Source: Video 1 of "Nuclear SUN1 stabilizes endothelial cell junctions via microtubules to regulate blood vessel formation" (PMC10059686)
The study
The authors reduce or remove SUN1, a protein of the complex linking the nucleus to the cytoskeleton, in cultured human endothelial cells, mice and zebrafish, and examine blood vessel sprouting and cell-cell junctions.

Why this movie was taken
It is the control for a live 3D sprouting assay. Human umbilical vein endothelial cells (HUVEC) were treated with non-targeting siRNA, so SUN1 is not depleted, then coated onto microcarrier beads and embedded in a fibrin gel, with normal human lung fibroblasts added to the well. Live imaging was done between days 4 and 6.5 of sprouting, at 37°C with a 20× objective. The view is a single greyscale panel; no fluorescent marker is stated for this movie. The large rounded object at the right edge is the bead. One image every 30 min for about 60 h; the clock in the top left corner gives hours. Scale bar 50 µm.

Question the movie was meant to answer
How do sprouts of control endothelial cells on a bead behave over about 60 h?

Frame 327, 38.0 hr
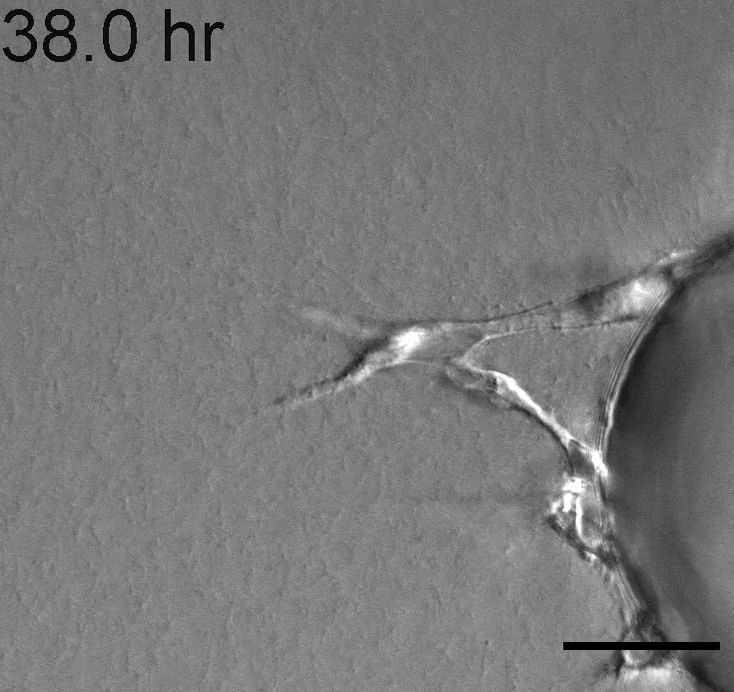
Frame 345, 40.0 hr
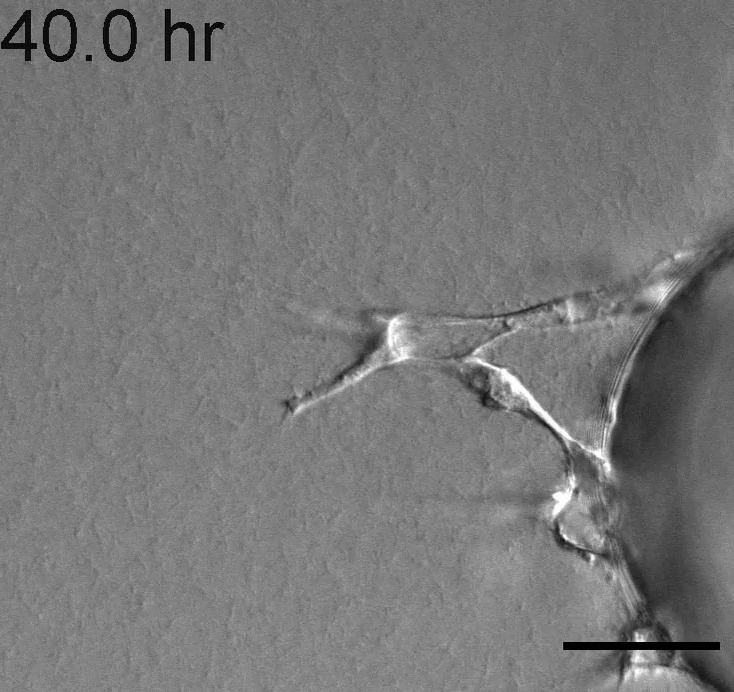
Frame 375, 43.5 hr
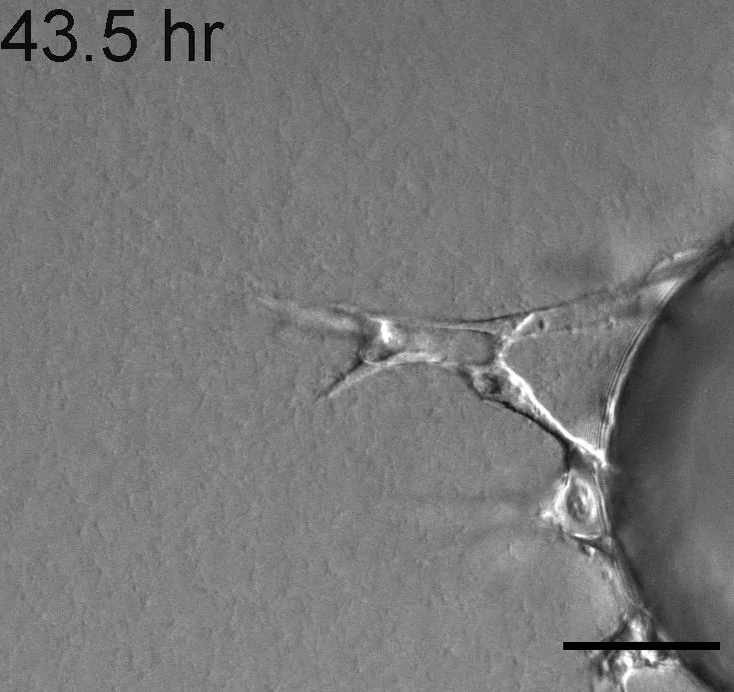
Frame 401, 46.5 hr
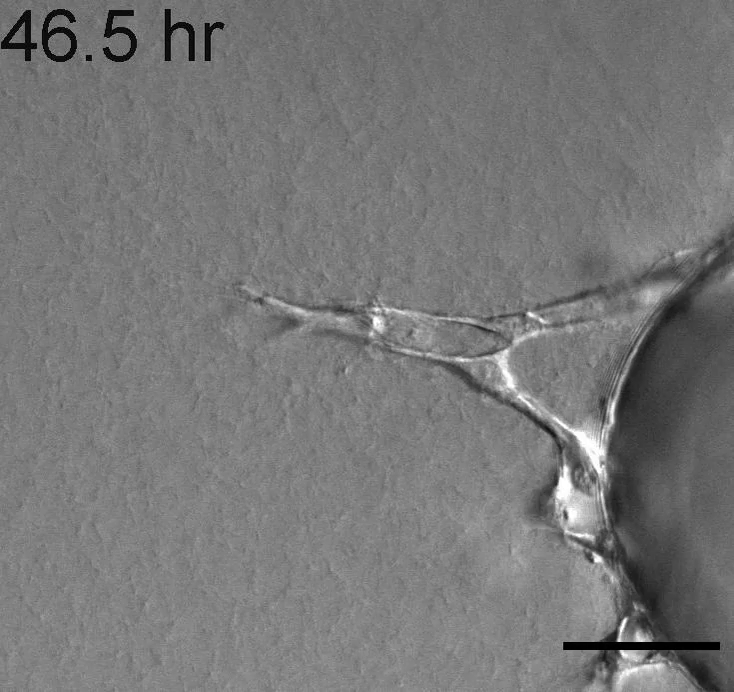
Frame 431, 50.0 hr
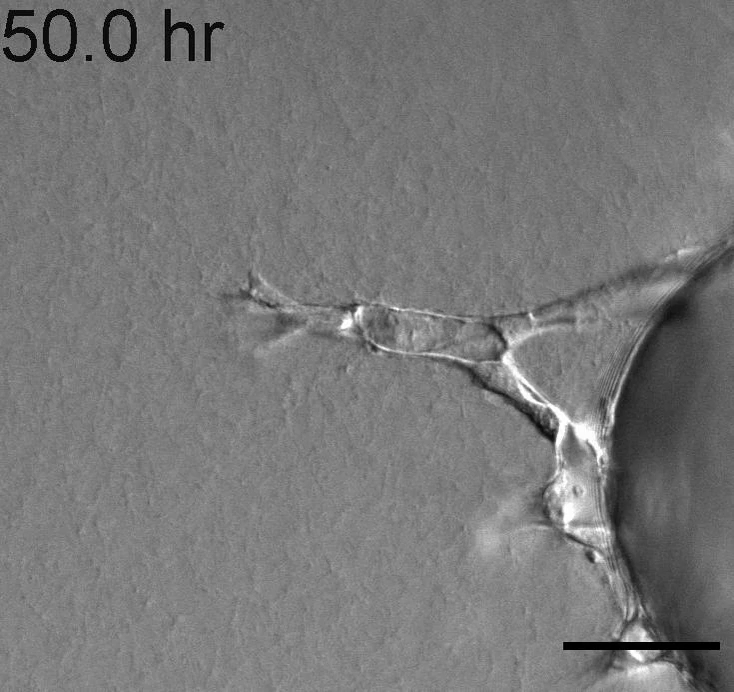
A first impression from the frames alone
The join travels toward the bead, stops for hours, then creeps, so the enclosed gel window shrinks. Frames: the bead-facing corner of the join moves roughly 10-12 µm toward the bead between 38.0 and 43.5 hr. It is nearly still until about 50 hr, then gains several more micrometres by 59.0 hr, and the sharp corner becomes a rounded arc. The window's lower corner also fills in during the last hour. The notes treat the join as a fixed connection. Inference: the arms may be zipping together along their length, as in partial loop closure. The pause starts about when the rounded bead-side end of the outer cavity appears (43.0-43.5 hr) and the fibrin stops moving, so a pressurised cavity or a matured junction might brake the zipping. Alternatives are a cell spreading into the corner or a change in focal plane.

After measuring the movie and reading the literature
Crotch between two joined vessel sprouts fills in
In the one case filmed, after two cultured blood-vessel sprouts joined, the corner between them moved about 14 µm into the gel they enclosed, quickly at first and then slowly, while the trapped patch of gel shrank by roughly 40%.

What is missing first: this is 1 event in 1 movie, in one unlabelled focal plane. The tests that would decide mechanism (nuclear, junction and lumen labels in 3D, more loops, perturbation) cannot be run here.

Two endothelial sprouts from one bead meet and enclose a triangle of fibrin. The first reader saw the far corner of this triangle move toward the bead, stop for hours, then creep.

The movement is real. Measured against the bead, the corner edge gains about 7-9 µm from 38 to 43.5 h, 2.4-2.7 µm by 50 h and about 4 µm more by 59 h; a kymograph shows it directly. Bead drift is about 1.3 µm. Gel ahead of the corner moves about 2 µm or less in each phase, so the cells overtake it, though by only 1-2.5 µm in the middle phase. Gel sharpness shows no refocusing break. The window loses roughly 40% of its area, and by eye the sharp apex becomes a rounded arc.

The three-stage timing is not supported. Slopes are 1.44, 0.26 and 0.37 µm/h. Of 15 usable fits, 12 place one slowdown at 43-44 h and none restarts near 50 h. There is a lull at 46-49.5 h, but 'stops, then creeps' is too strong. One step of 1.6-4 µm at 42.5-43.0 h, just as the rounded cavity end sharpens, could be an edge coming into focus.

The best reading is that the branch point broadens and fills the crotch (inference, about 55%). One measurement goes against it as the whole story: in a leak-prone sector analysis, later area loss lies mostly along the arms, not at the corner. The cavity end moves with the corner only from about 43 to 46 h, which fits pushing as well as braking, and the fibrin does not stop moving. Zippering remains possible (about 20%).

The paper uses this movie only to show elongation; the triangle appears in Figure 2D without comment. The knockdown movie has no such loop, so no repeat was possible. The nearest opened result is zebrafish plexus imaging, where all meshes and pillars shrank without blood flow; in chick CAM, tissue islands vanish as capillaries coalesce, and loops and partial fusion are described in fibrin bead cultures. What is left as new is the time course of one corner in one loop: a single case of a known kind.

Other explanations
1. True zippering (a junction lengthening along both arms): about 20%. For: the arms share a longer common stalk. Against: the apex rounds. No junction marker, so untested.

2. Change of focus or of which cell outline is sharp: about 15%. It is a serious candidate for the single step at 42.5-43.0 h and for part of the late area loss. Against it as the whole story: gel texture shows no break, and the edge also moves steadily before and after the step.

3. Pressurised cavity or matured junction brakes the advance: about 7%. For: the slowdown begins as the cavity end sharpens (43-44 h), and a lull follows at 46-49.5 h. Against: one coincidence; the rim moves with the corner just before, which fits pushing equally; the edge still moves at 0.26 µm/h; window gel moves a further 0.7-2.0 µm at 43.5-50 h, so the fibrin does not stop.

4. Bead drift or gel carriage: about 3%. Measured and too small overall.

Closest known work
NEAREST: PMC10706262 (opened, passages read), zebrafish caudal vein plexus live imaging. Sprouts enclose meshes; in no-flow silent-heart embryos all meshes and pillars decreased in cross-section over time; some pillars merge with a vessel wall by reversed wall folding. Same: an endothelium-enclosed window shrinks without flow. Different: in vivo, no corner tracking in the passages read. Left as new here: only the time course of one corner in one HUVEC fibrin-bead loop.

PMC8669669 (opened, passages read): coalescent angiogenesis in chick CAM; tissue islands disappear as parallel capillaries coalesce ('inverse intussusception'). Different: perfused and flow-linked.

PMC10849774 (opened, passages read): fibrin bead assay day by day; anastomosis, partial fusion followed by splitting, and loops described. No window or corner dynamics found.

PMC4673462 (opened, passages read): endothelial junctions form by anastomosis or cluster thinning; different.

PMC11767722 (opened, passages read): HUVEC network pruning under perfusion; different.

Abstract only: PMC6594931 (cell mixing in sprouts), PMC7008250 (epithelial zippering in neural tube).

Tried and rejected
Watershed and polar-ray areas leaked into the low-contrast upper arm and were replaced by connected-gel area in a fixed bead-referenced box; the sector losses of a check are still reported because they go against crotch filling as the only cause. Direct registration of window gel failed after about 49 h and was replaced by template tracking with an imposed-shift control; individual rows near the corner still scatter (for example -2.2 µm). Threshold 30 with the minimum edge statistic gave outliers and was discarded. The rim minimum before 43 h has little contrast and is not interpreted. 'Stop then restart at 50 h' was tested by breakpoint fits and selected in 0 of 15. The Video 2 gap was rejected as a second case.

